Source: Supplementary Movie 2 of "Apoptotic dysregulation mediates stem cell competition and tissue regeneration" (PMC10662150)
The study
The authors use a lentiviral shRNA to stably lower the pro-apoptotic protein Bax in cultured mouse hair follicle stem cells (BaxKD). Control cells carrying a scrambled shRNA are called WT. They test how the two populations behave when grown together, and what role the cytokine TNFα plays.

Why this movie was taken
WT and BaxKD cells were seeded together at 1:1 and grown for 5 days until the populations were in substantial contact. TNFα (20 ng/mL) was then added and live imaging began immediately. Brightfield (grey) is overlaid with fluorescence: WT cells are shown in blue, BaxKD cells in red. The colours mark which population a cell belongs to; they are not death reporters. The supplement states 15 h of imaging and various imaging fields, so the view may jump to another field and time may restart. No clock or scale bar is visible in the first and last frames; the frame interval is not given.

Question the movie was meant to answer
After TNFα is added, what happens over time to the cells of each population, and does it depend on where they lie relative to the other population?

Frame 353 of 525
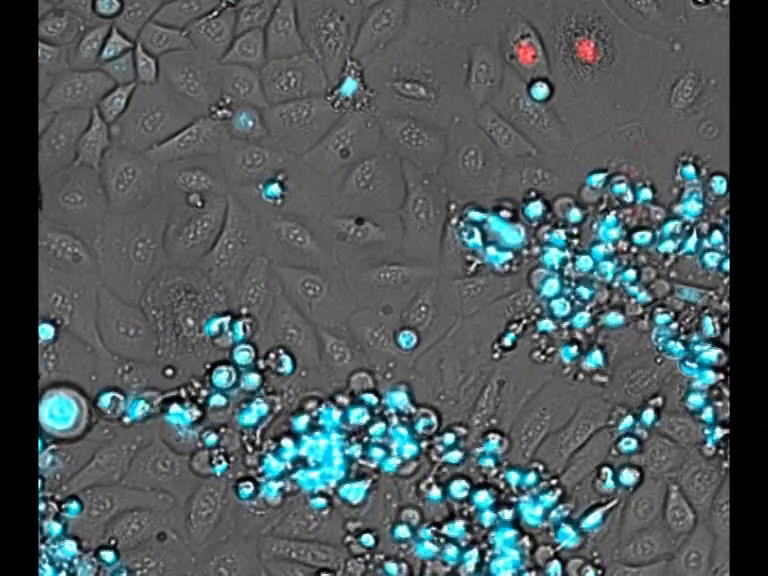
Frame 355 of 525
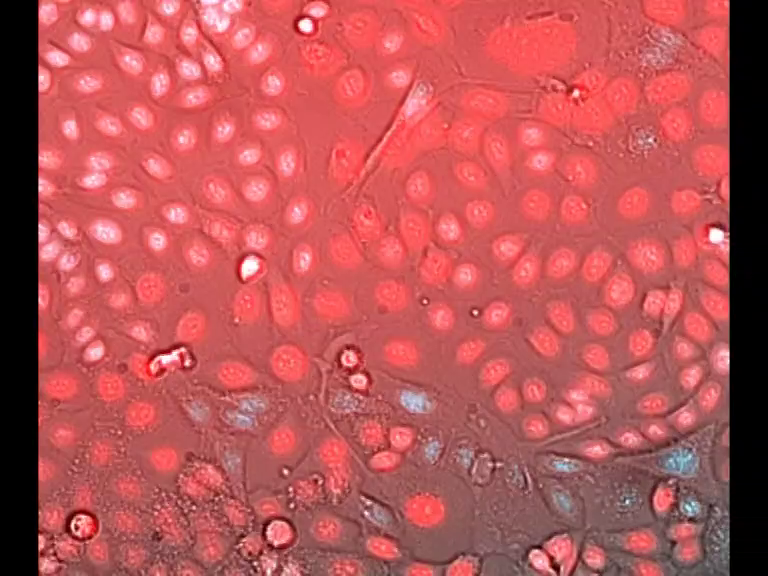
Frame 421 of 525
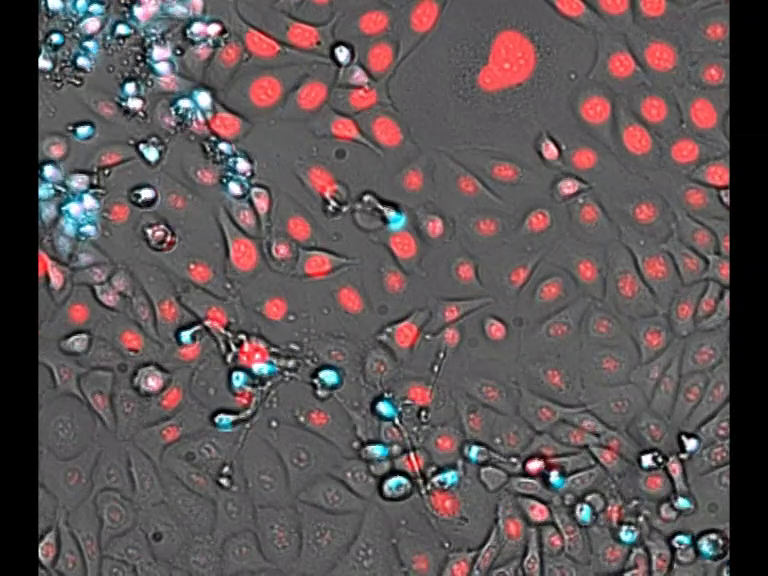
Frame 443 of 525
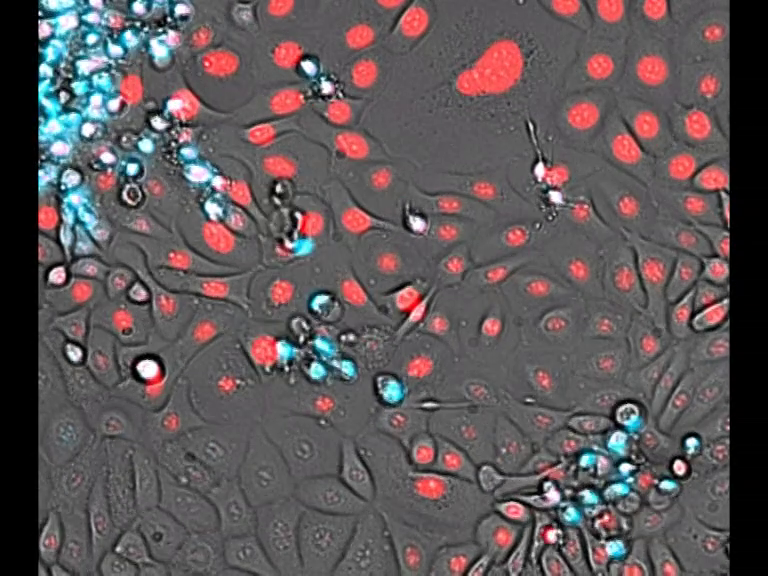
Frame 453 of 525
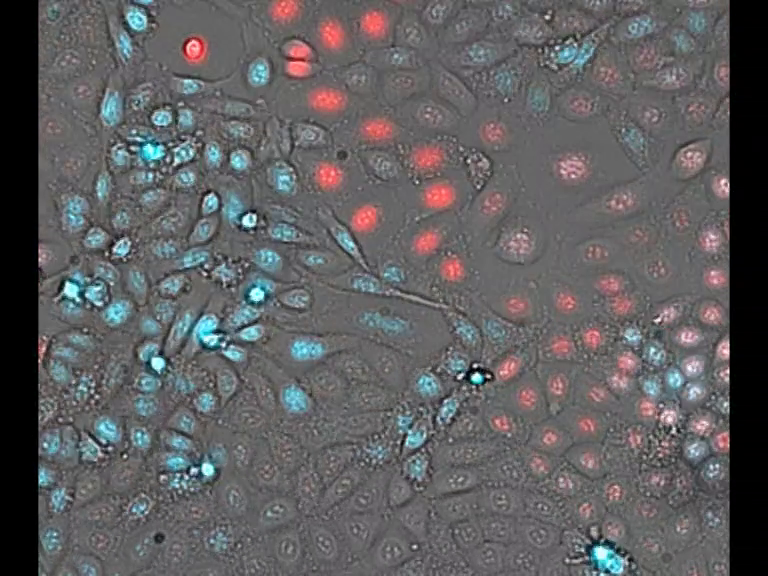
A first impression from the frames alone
Some BaxKD or unlabelled cells may enter a granular, bleb-fringed state and recover. Seen: several attached BaxKD nuclei at the lower left of the fifth field have a dense fringe of small granules or blebs at 355-360. By 375-390 cells there look smooth and flat, with no matching set of corpses. Similar granular zones around unlabelled or faint cells clear by about 120 and 480. In WT cells of the fourth field a similar fringe (270-289) is followed by condensation. Inference: low Bax may let cells begin caspase- or ROCK-driven blebbing without mitochondrial commitment and then recover. Recovery from early apoptosis (anastasis) is known in other cells. Debris settling on healthy cells and drifting off is the main alternative.

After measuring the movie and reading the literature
Bubbly-edged low-Bax cells turn smooth and live
In one field, 12 of 15 low-Bax stem cells whose edges looked bubbly after TNFα was added became smoother while their nuclei stayed in place, but the same change was seen in a few low-Bax cells without added TNFα, so a rescue from death is not shown.

The tests that would decide the cause cannot be run here: there is no caspase reporter, membrane dye or ROCK inhibitor, and no culture of one genotype alone. What follows is about what cells look like.

At the start of field five, BaxKD cells at the lower left are ringed by fine granules. The first reader suspected that they had begun apoptosis under TNFα and backed out.

The visible part holds. Of 15 nuclei chosen as granular, 12 fell below a texture score of 5, most between frames 361 and 377; two were never above it and one was lost. Fourteen were followed to frame 397 or later, only one to the end. Crops show rings centred on single nuclei, lost cell by cell, with the nucleus left in place. Low-granule nuclei stayed at 3.0-3.4 meanwhile, which speaks against focus, although the granular set stopped at 4.4. One pair went granular, compact, granular and smooth. The granule pattern is close to fully renewed between frames in three patches, though the range overlaps that of a dust speck.

The proposed meaning is not supported. Granules are there in the field's first frame, when imaging began immediately after TNFα. In the untreated movie, 4 of 11 granular BaxKD nuclei also cleared and were followed to the end; the set median later rose again, so this is weak support. By eye no condensation came first, but this was not measured. Untreated WT cells also carry granules for much of a field, and 31 of 42 nuclei in such a patch were tracked to near its end. Half of those listed at the last frame (14 of 28) are bright enough to be condensed or piled cells, so this shows persistence of the fringe in some WT cells, and does not show survival or recovery. Fig. 1m has an untreated WT cell with a granular patch for 4.5 h. Aborted apoptosis remains possible, because untreated co-cultures contain TNFα made by BaxKD cells.

What remains is modest: in BaxKD cells of these two fields, a granular fringe did not by itself mean death. Under TNFα, 3 of 54 WT nuclei in a granular field were tracked to the end, but lost tracks need not be deaths.

The figures and text opened do not report the reversal. The nearest opened papers are on non-apoptotic ROCK-linked blebbing and on recovery from true apoptosis. A caspase-3/7 reporter with a membrane dye, each genotype alone, would settle it.

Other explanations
1. Aborted apoptosis (anastasis) allowed by low Bax, about 0.18. For: blebbing is an apoptotic sign in this paper; 12 of 15 cleared; BaxKD-made TNFα is present even in the untreated co-culture; no WT return to smooth was counted, so a Bax dependence is not excluded. Against: granules present at the first frame; 4 of 11 clear without added TNFα; no condensation first, by eye. Needed test (caspase reporter) cannot be run.
2. Thin overlying granular sheet or cell sliding over the layer, about 0.09. For: a granular zone seems to move over unlabelled cells in control frames 1171-1243, and flap-like edges appear at clearing. Against: rings follow single nuclei in field 5.
3. Debris settling and drifting off, about 0.08. For: corpses nearby; correlation loss cannot exclude moving debris, and the dust range overlaps the highest granular values. Against: rings centred on nuclei, staggered clearing, recurrence in one pair.
4. Focus or display change, about 0.05. For: the red background fades and cell borders sharpen with time. Against: smooth nuclei stayed at 3.0-3.4 while granular ones fell.
Replacement by neighbours is unlikely in tracked nuclei.

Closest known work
Nearest opened: PMC5562711 (opened, passages): non-apoptotic ROCK-1-linked blebbing in retinal epithelium and endothelium, discussed as reversible. Same: blebbing without death. Differs: tissue, diabetic stress, no single-cell tracking. What is left as new is only the tracked granular-to-smooth change in BaxKD hair follicle stem cells.
PMC6170572 (opened, passages): anastasis; cells recover after blebbing, shrinkage and caspase activation once the stimulus is removed. Same: recovery after blebbing. Differs: death markers shown there, none here, and here TNFα was not removed.
PMC10778383 (abstract only): blebbing in a subset of HT1080 cells in one culture. Same: heterogeneity. Differs: induced, tumour cells.
PMC5655817 (abstract only): anastasis Q&A.
One search on hair follicle stem cells or keratinocytes found nothing matching.

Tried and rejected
A granule count at 7-20 px was kept only to choose cells: 55 nuclei across the field exceeded its loose cut-off, and many never fell below its lower cut-off because borders also give peaks. That count therefore did not show the clearing; the texture score and crops do.
The claim in my first version that untreated granular WT cells survive was too strong and is narrowed: tracked is not alive.
WT nuclei were scored as a set, not one by one as granular or smooth.
No duplicate frames; field cuts at 88, 177, 266, 355, 444. The control movie was available only every third frame. Nuclear size, condensation and BaxKD deaths were not measured.

